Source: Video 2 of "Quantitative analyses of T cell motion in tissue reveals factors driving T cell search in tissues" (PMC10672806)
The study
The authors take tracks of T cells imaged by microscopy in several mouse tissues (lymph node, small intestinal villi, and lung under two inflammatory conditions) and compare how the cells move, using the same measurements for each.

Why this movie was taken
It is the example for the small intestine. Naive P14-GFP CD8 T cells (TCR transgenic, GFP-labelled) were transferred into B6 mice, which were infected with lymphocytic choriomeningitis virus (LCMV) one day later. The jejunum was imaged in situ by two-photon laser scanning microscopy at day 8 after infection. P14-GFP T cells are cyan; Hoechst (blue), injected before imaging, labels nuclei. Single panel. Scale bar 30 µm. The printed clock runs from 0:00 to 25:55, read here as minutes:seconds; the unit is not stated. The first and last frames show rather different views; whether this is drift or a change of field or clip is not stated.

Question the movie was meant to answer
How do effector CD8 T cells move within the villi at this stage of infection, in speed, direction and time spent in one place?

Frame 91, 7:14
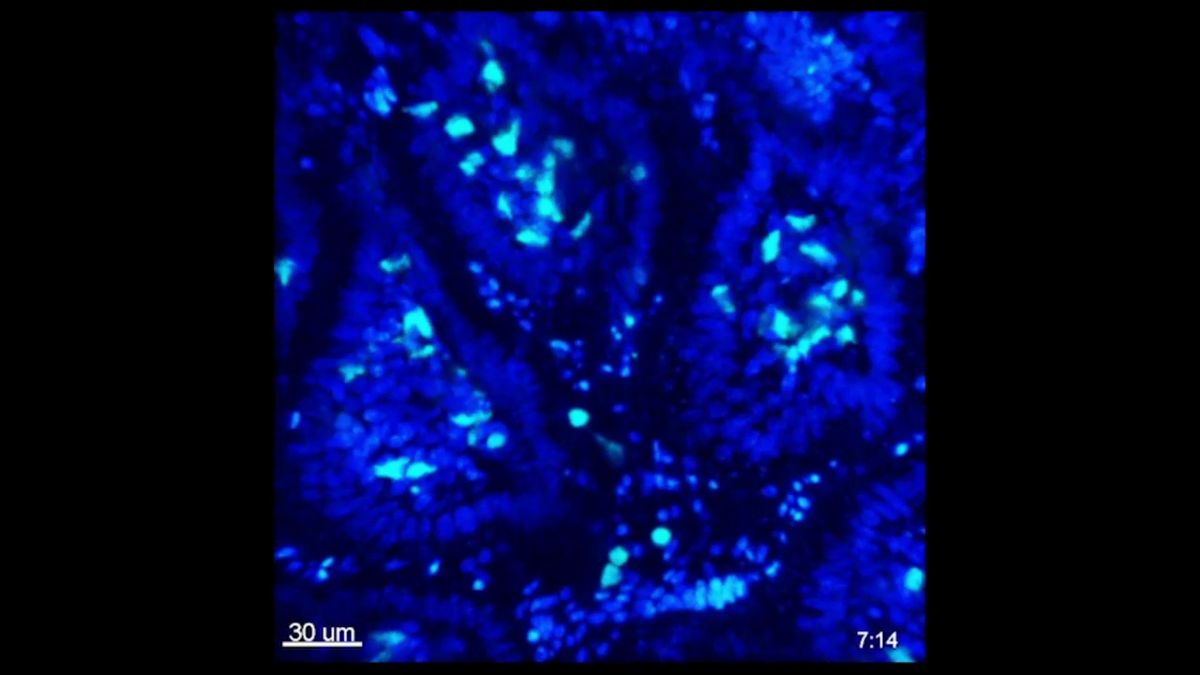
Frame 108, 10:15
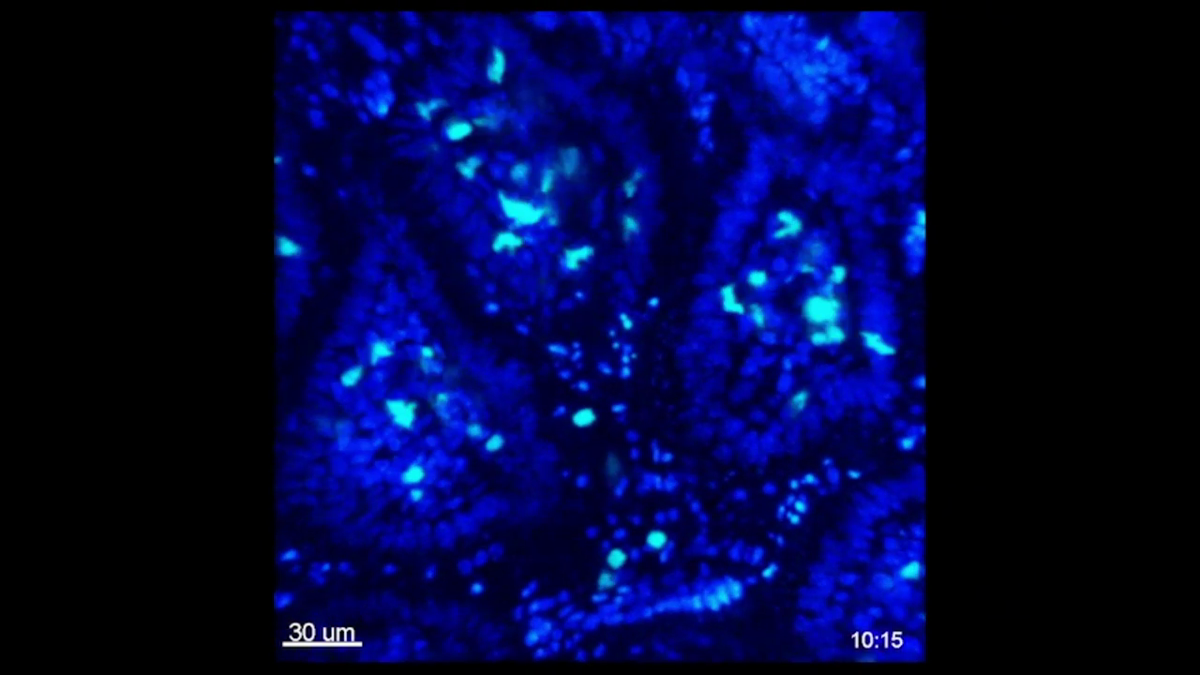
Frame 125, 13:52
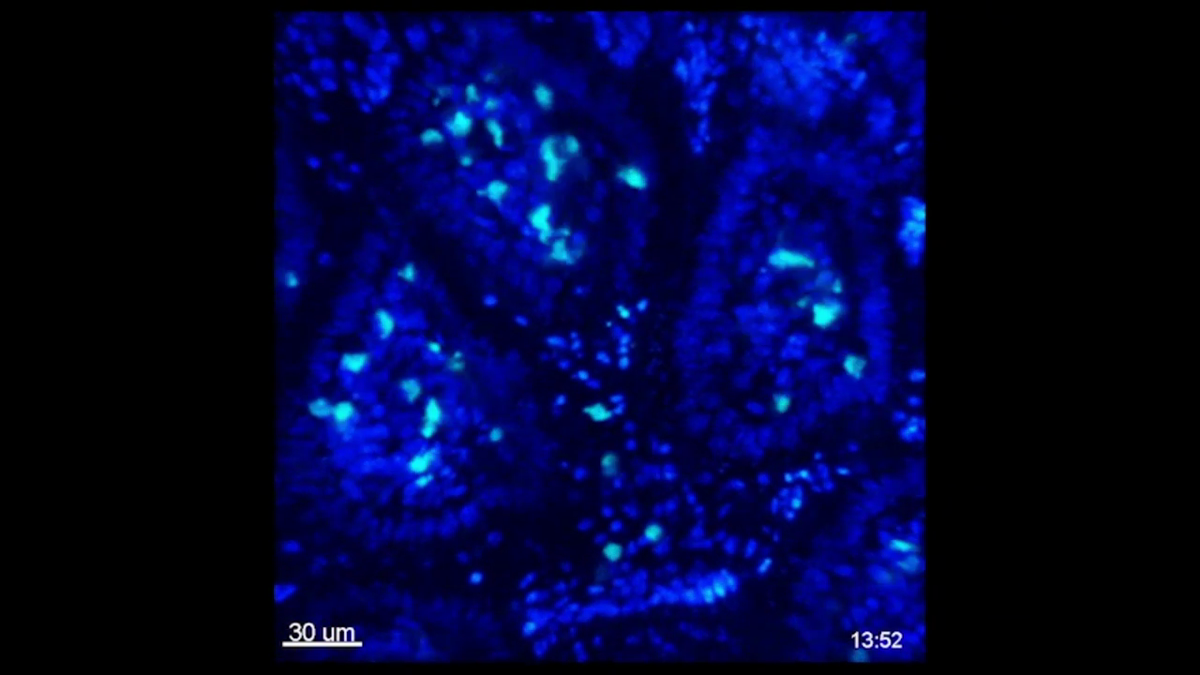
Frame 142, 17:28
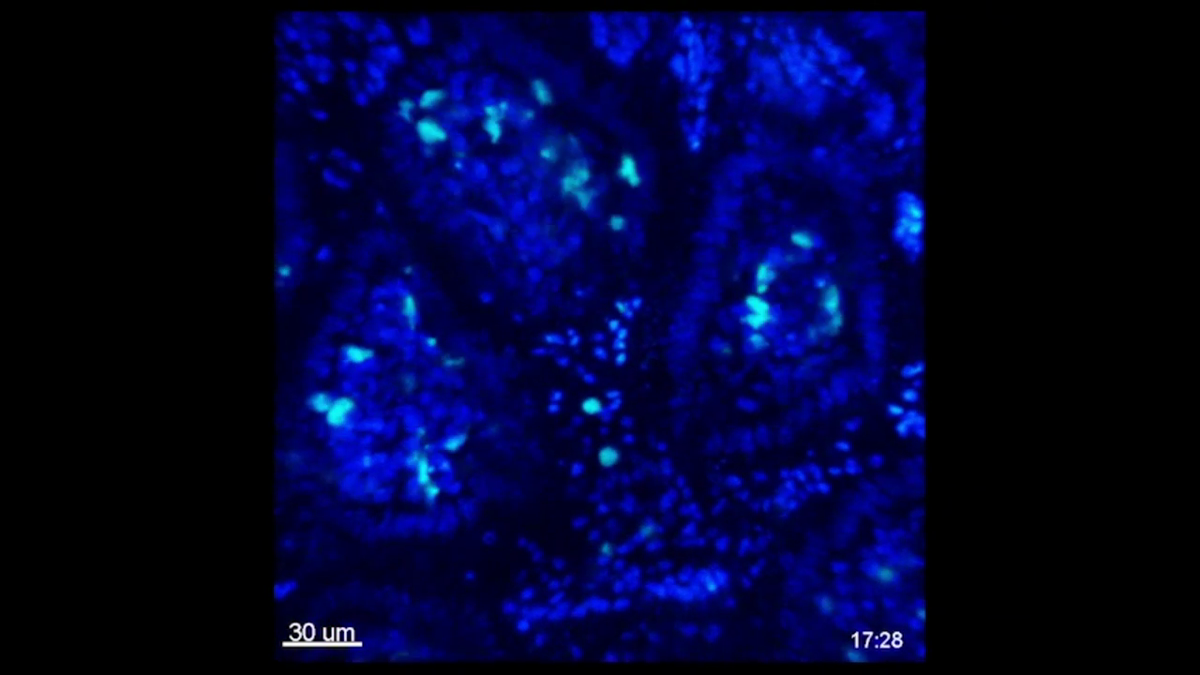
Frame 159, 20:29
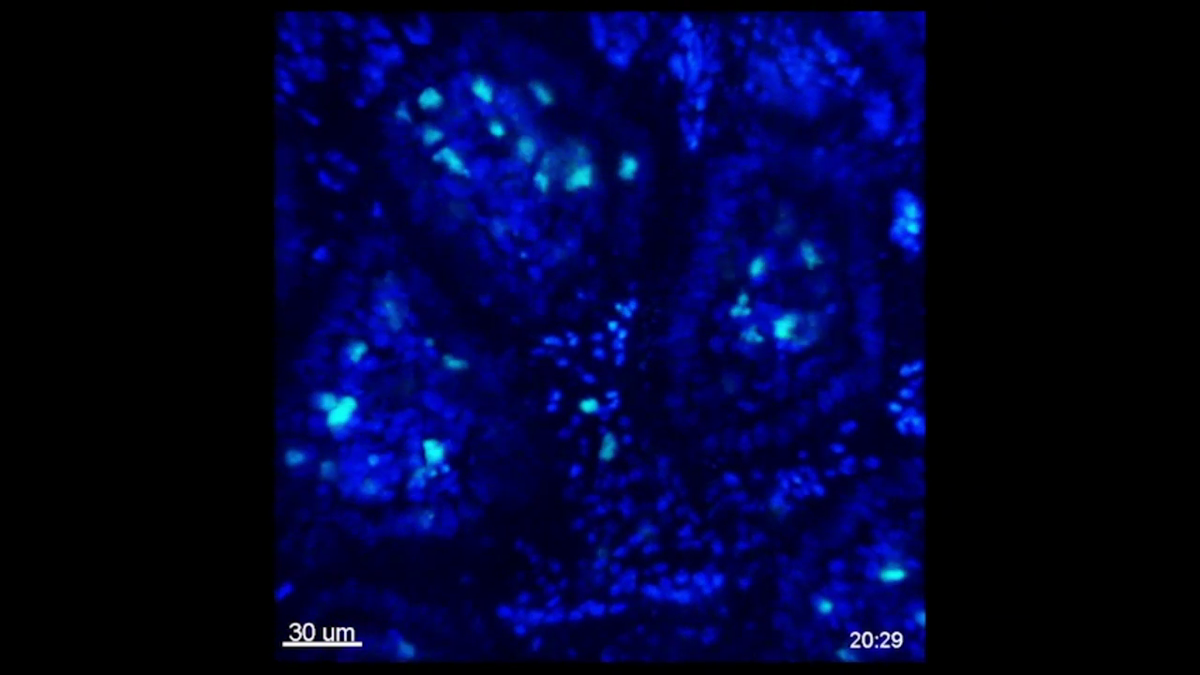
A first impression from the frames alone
Two GFP-positive bodies in the presumed lumen change shape, unlike the smooth spheres lower in the same gap. Frames: the upper body is faint near 3:37-4:13 and bright and round by 5:25. A thin dim streak trails from it at about 5:25-7:50. A second body brightens at or near the far end of that streak from about 10:51. The upper body is angular near 11:27-14:28 and rounder later. The lower one becomes wedge-shaped near 19:17-24:06. Two smooth round bodies lower in the gap only brighten, fade and drift slightly. Inference: the gap may hold two classes, inert shed bodies and living GFP-positive cells, possibly P14 cells that left the epithelium. The streak could be a cell process or the edge of the second cell entering focus. The gap may also contain unlabelled tissue, such as an out-of-plane villus surface, so lumen is an assumption.

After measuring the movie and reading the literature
Two of five gap GFP bodies creep, reshape
In the debris-filled gap between gut villi, two of five GFP-labelled bodies creep and change shape while two round ones and the loose nuclei around them stay put, which suggests living cells, but the movie cannot show what cell type they are or whether they lie outside the villus lining.

What the movie cannot test comes first: there is no z-stack, brush-border marker, viability dye or cell-type stain, so identity, viability and exit from the epithelium remain inference.

The gap between three jejunal villi holds small, nearly motionless Hoechst-stained nuclei and five GFP bodies that I followed. Two of the five change shape and move; two stay round and fixed; one is lobed and cannot be classified.

The series is continuous, 44 volumes about 36 s apart. The upper body is nearly round until frame 108, stretches to an aspect ratio of 1.5-1.85 at frames 111-132 with an almost steady area, then rounds up. In the same volumes, at similar brightness, two round bodies stay below 1.2. Measured only against those two, the upper body moves 8.6 µm over frames 99-129, while they shift 0.5 µm from each other. It then becomes round and still for several minutes, like the bodies it is contrasted with. The lower body varies from 1.04 to 1.97 and wanders 31 µm in 13 min, but its first excursion coincides with a change in visible area, so focus may contribute. The streak belongs to the lower body, whose tapered part comes into view.

These two are best explained as living, slowly motile cells. Their size and outline match GFP cells in the villi, which makes P14 T cells likely but not shown. Their speed, about 2.4 µm/min when moving, is a two-dimensional figure for two cells; the paper's day-8 median is 6.5.

Lumen is favoured by smaller nuclei on a darker background than in the villus cores, and by a strip resembling shed epithelium. Against it, epithelial haze covers the place where the upper body first appears, and the gap moves with the villi. The contrast between dead spheres and live cells is not supported: no death marker exists, one lower body is lobed, and a moving body can look round and still.

The paper's text passages and the seven figures opened, including all six villus day-5/day-8 supplements, show only pooled motility plots. No other movie shows gut. The original 2019 paper could not be read. The nearest opened report is motile neutrophils in the lumen of Salmonella-infected caecum; live shed cells in small-intestinal lumen are also known. What would be new is two possible CD8 T cells moving between villi during a viral response, a new case of a known kind. The original z-stacks with a brush-border marker would decide it.

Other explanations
1. Rigid objects cut at changing depth: about 10% for upper, 20% for lower. For: focus drifts, and the lower body's area and brightness change with its first excursion. Against: upper elongates and rounds at nearly constant area, and moves, beside two unmoved round bodies in the same volumes.
2. Bodies in tissue (epithelium, tangential villus surface, lamina propria): about 35%. For: early haze, coupling to villi. Against: nuclear size, background and arrangement.
3. Not P14 (autofluorescent cell, or phagocyte with GFP debris): about 15-20%. Hue cannot decide: bright gap bodies, including round ones, have G/B about 0.93; villus cells 0.78-0.82.
4. Scan jitter or shear: below 5%; neighbours would deform and move equally.
5. Streak as a bridge between the two cells: below 10%; it continues into the lower cell.
6. No two classes: the round bodies may be arrested live cells. Cannot tell. In favour: the upper body is round and still at frames 138-159, and the third body is lobed. 'Inert shed bodies' is unsupported.

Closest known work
NEAREST OPENED: PMC3321032, motile, viable GFP neutrophils filmed in the lumen of explanted mouse caecum in Salmonella colitis. Same: live leukocytes moving in gut lumen. Differs: neutrophils, caecum, bacterial colitis, explant. LEFT AS NEW, if location and identity hold: two GFP bodies, possibly P14 CD8 T cells, moving between jejunal villi in situ at day 8 of LCMV.
PMC12087371 (opened): live shed cells in mouse small-intestinal lumen, mostly CD45-negative epithelium; flow cytometry, no motility.
PMC9477741 (opened): intravital villi with Hoechst, ILC3 and T cells; no luminal cells in the passages returned.
PMC2900258 (abstract only): leukocyte clearance across airway epithelium into the lumen; same concept, another organ.
PMC10189005 (abstract only): migrating gamma-delta intraepithelial lymphocytes, within epithelium.
No paper filming CD8 T cells in small-intestinal lumen was found; 10 searches of open titles and abstracts only.

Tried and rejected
Splices or repeats: only normal frame repetition. Registration error: the movement survives without image registration. Hue as a GFP test: uninformative. Blue excess as a nucleus test: B-G 20-74 in all bodies against local background 69-103, uninformative. Round body 2 AR near 2.8 at frames 93-96 is a merge with the third body (area 77-85 µm²) and was dropped. Lower body at frames 111-117 too dim or mixed for shape; excluded. Receding haze as evidence of exit: focus drift explains it equally. Upper-body shrinkage at frames 141-185: focus, not counted. 'All lower bodies are smooth spheres': rejected for 1 of 3. A single-number shape overlap separates weakly (four volumes apart: upper 0.81 overall, 0.74 mid-phase; round body 1 0.86; lower 0.64), so aspect ratio and motion carry the case.

